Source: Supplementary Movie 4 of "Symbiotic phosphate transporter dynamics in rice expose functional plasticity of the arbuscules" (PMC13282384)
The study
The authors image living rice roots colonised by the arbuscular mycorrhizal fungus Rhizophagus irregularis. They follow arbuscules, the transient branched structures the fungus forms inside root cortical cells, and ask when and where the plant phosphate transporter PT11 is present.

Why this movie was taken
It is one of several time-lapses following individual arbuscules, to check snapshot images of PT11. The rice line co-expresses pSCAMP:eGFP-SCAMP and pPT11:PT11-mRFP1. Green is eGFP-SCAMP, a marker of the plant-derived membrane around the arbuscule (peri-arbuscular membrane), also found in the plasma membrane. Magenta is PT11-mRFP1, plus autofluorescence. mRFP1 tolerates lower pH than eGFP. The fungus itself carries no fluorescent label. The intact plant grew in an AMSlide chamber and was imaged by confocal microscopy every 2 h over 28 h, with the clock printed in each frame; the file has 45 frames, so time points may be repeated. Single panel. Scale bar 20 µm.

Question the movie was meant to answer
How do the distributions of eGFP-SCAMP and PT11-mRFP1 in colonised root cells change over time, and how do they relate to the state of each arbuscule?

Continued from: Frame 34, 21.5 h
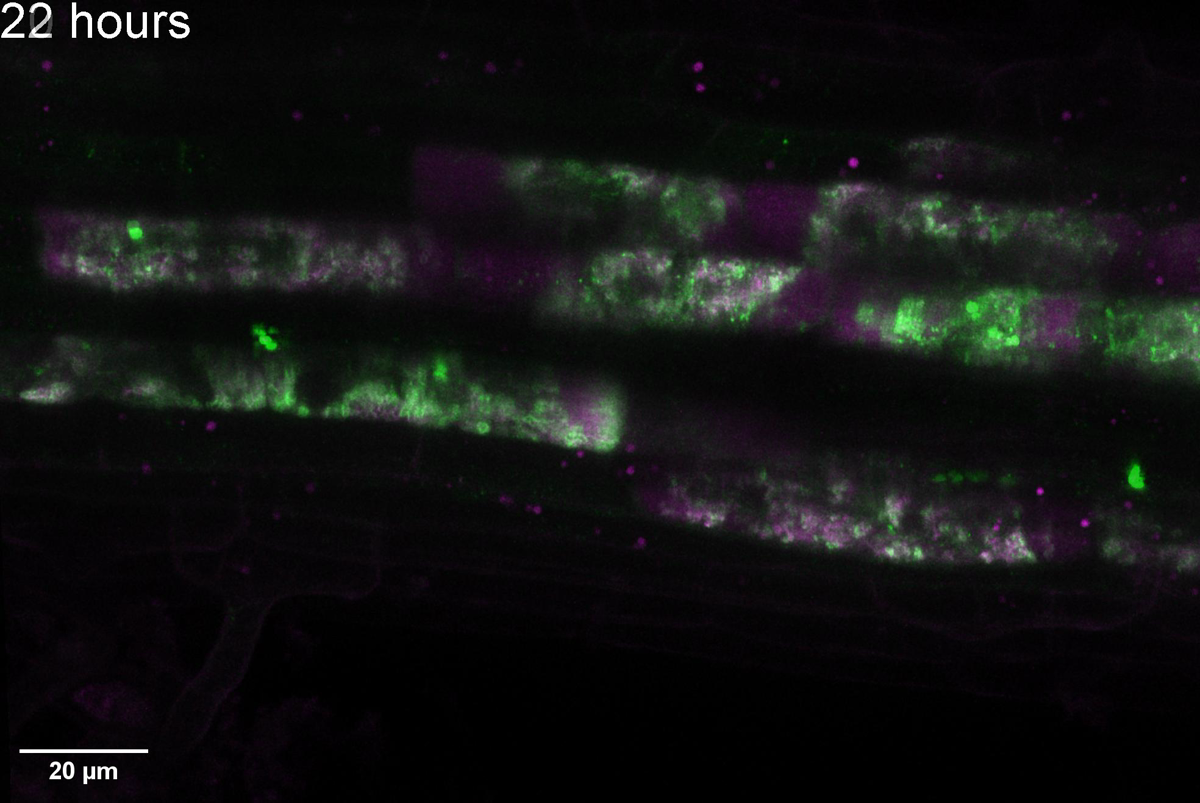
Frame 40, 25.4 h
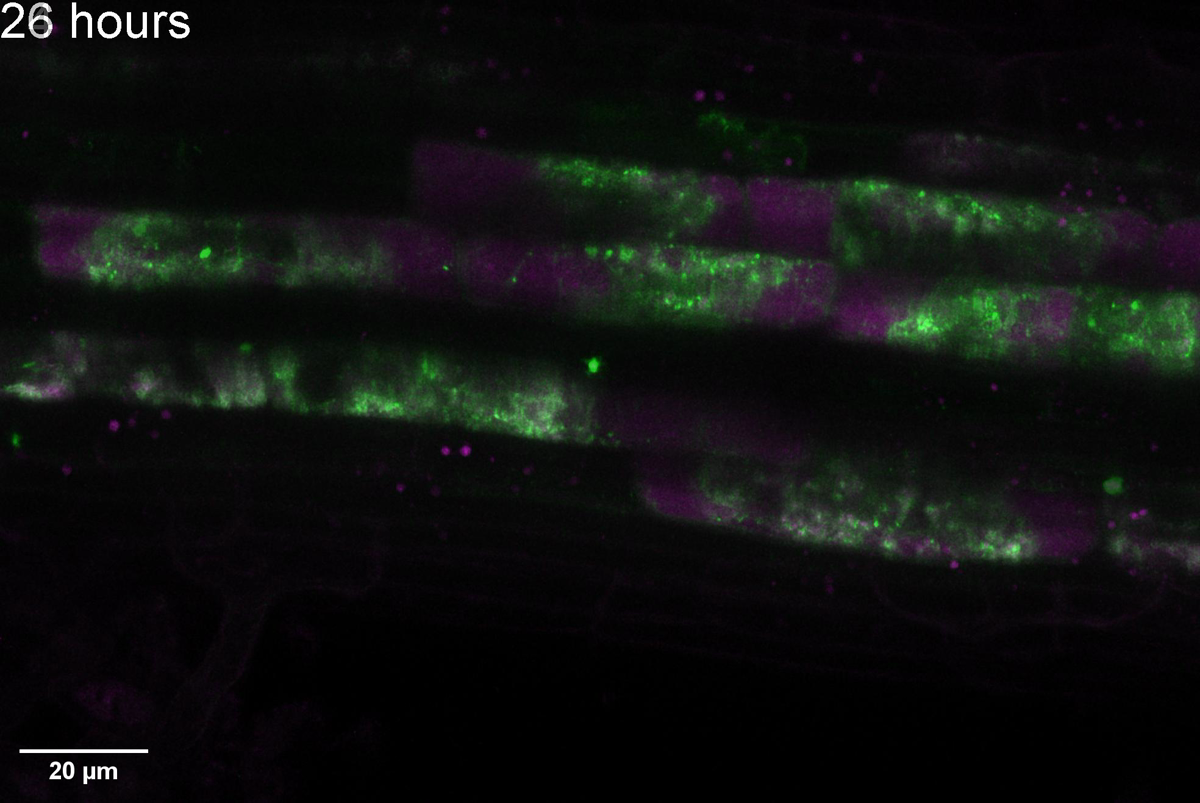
The left and lower-right arbuscules, the most recent to collapse, now follow the earlier ones, losing PT11 relative to SCAMP. The left one still carries both markers at 22 h, tips toward SCAMP by 24 h and is SCAMP-dominant by 26 h, about 6 h after it began to coarsen. The lower-right one shifts similarly but keeps some mixed clumps along its lower edge. Smooth mRFP1 persists in the spaces they vacated at their cell ends, again fitting transfer to the vacuole.

In the middle cell, SCAMP clumps loosen into finer texture and discrete puncta, while mRFP1 fills the end up to a thin SCAMP outline, probably plasma membrane. The puncta could be fragmenting peri-arbuscular membrane or endomembranes; these markers cannot separate them.

The right cell of the lower-left pair finally begins to collapse. Its PT11-rich far end draws back by about 9 µm between 22 h and 26 h and dims sharply by 26 h. Smooth mRFP1 brightens in the space beyond as SCAMP there thins, and its edge follows the retreating arbuscule, so a focus shift is an unlikely explanation. Its left neighbour keeps both markers.

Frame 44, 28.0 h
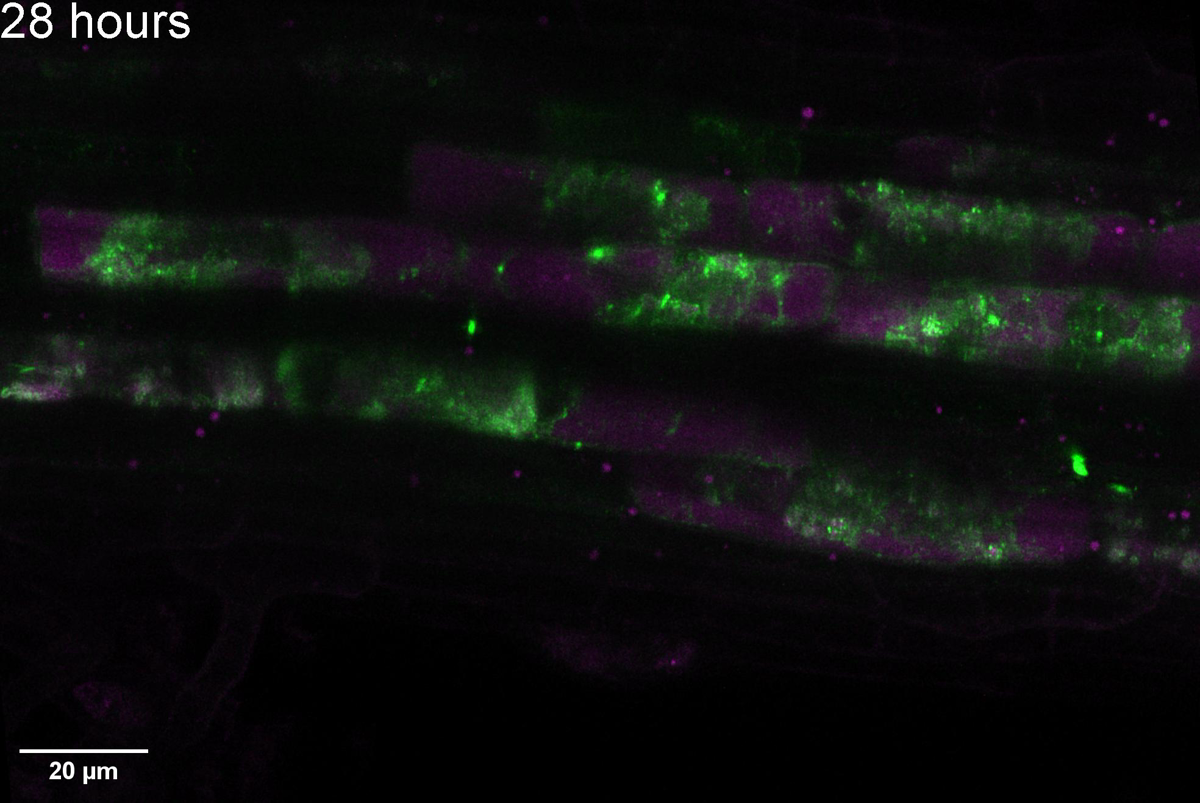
The late lower-left arbuscule continues to collapse. Its far end draws back a further 4 µm or so by the 28 h scan, leaving a sharp SCAMP-rich edge that has lost most of its PT11. Smooth mRFP1 brightens slightly in the space beyond, crossed by thin SCAMP strands, probably cytoplasm or plasma membrane around a vacuole. The cell on its left, the last to gain PT11, still carries both markers without clumping, so neighbours remain out of step.

The lower-right arbuscule contracts further from its left end, and the left one shrinks at its right end, with mRFP1 in the vacated spaces. In the middle cell and the one above, SCAMP puncta give way to fewer, larger bodies and short rods, possibly from fusion or bunching of leftover membrane.

Across 28 h, SCAMP-marked membrane precedes detectable PT11, PT11 persists into early collapse, and SCAMP outlasts it. The leader, first to gain PT11, was also first to clump and lose it. Vacuolar delivery of PT11 fits but remains inferred, since no vacuole marker is present.

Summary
Rice cortical cells host the unlabelled fungus by wrapping its branches in peri-arbuscular membrane. In other work, PT11 in this membrane takes up fungal phosphate (PMC13655796). At 0 h SCAMP marked compact bodies, haze and one lobed patch, without arbuscule-shaped PT11. SCAMP patches spread through several cells by 4 h, probably through secretion around growing branches. PT11 joined the leading cell by 2 h, was faint in the left and middle cells at 4 h, rose steeply to 8 h, and reached the late lower-left cell by 8–12 h and its left neighbour by about 14–16 h. Fine rings carrying both markers suggested membrane around branches. The right-hand leader drew into clumps by 12 h, the upper-middle arbuscule by 14 h, the middle one by 16 h, and the left and lower-right ones by 20–22 h. The leader became SCAMP-rich by 18 h, the middle by 22 h and the left by 26 h, while smooth mRFP1 filled vacated cell ends, probably vacuoles. The late lower-left cell retracted about 13 µm from 22 to 28 h, but its left neighbour still carried both markers.

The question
The movie answers this partly, and clearly for the order of events. SCAMP-marked membrane comes first, without detectable PT11 (0 h; lower-left cell at 6 h). PT11 then overlaps SCAMP in finely branched arbuscules (left cell, 6–18 h). Both persist in early collapse (leader, 12–14 h; middle cell, 16–18 h), although earlier snapshots did not detect PT11 in degenerating arbuscules (PMC13655796). PT11 then falls as SCAMP holds or rises, while diffuse mRFP1 appears beside the arbuscules (clear from 14 h, widespread by 22 h). Timing belongs to each arbuscule, since neighbours differ within one scan; in a companion recording (Supplementary Movie 5) one arbuscule keeps both markers to 52 h while its neighbour loses PT11 by about 40 h, which argues against bleaching. Fungal state is inferred from membrane shape. Slow mRFP1 maturation, 2-h sampling and small focus changes limit exact delays, and PT11's vacuolar fate is unproven.

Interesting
1. Smooth mRFP1 fills cell ends as arbuscules collapse (first near the upper-middle one at 12–14 h). This could be PT11, or cleaved mRFP1, entering the vacuole. I am moderately confident; autofluorescence could contribute. Test with a tonoplast marker, untagged roots, immunoblots for free mRFP1, and blocked endocytosis or vacuolar trafficking.

2. Bright SCAMP bodies, about 3 µm wide and largely lacking PT11, are of two kinds: some stay beside one arbuscule for 16 h or more, others between cell files move, cluster and vanish between scans. The fixed ones could be entry or trunk sites, the mobile ones endomembranes or membrane at moving hyphal sites. Their behaviour is fairly certain, their identity is not. Test with organelle markers, a fungal label, imaging every few seconds and electron microscopy.

3. Regions that gain PT11 first often lose it first: the right-hand leader among arbuscules, and the far end of the late lower-left cell, while its still later neighbour keeps PT11. The upper-right arbuscule is an exception, gaining PT11 early but collapsing with later ones. Lifetime may be set locally by branch age. Confidence is low, with few examples. Test with a fungal label, three-dimensional tracking of many arbuscules and photoconvertible PT11.

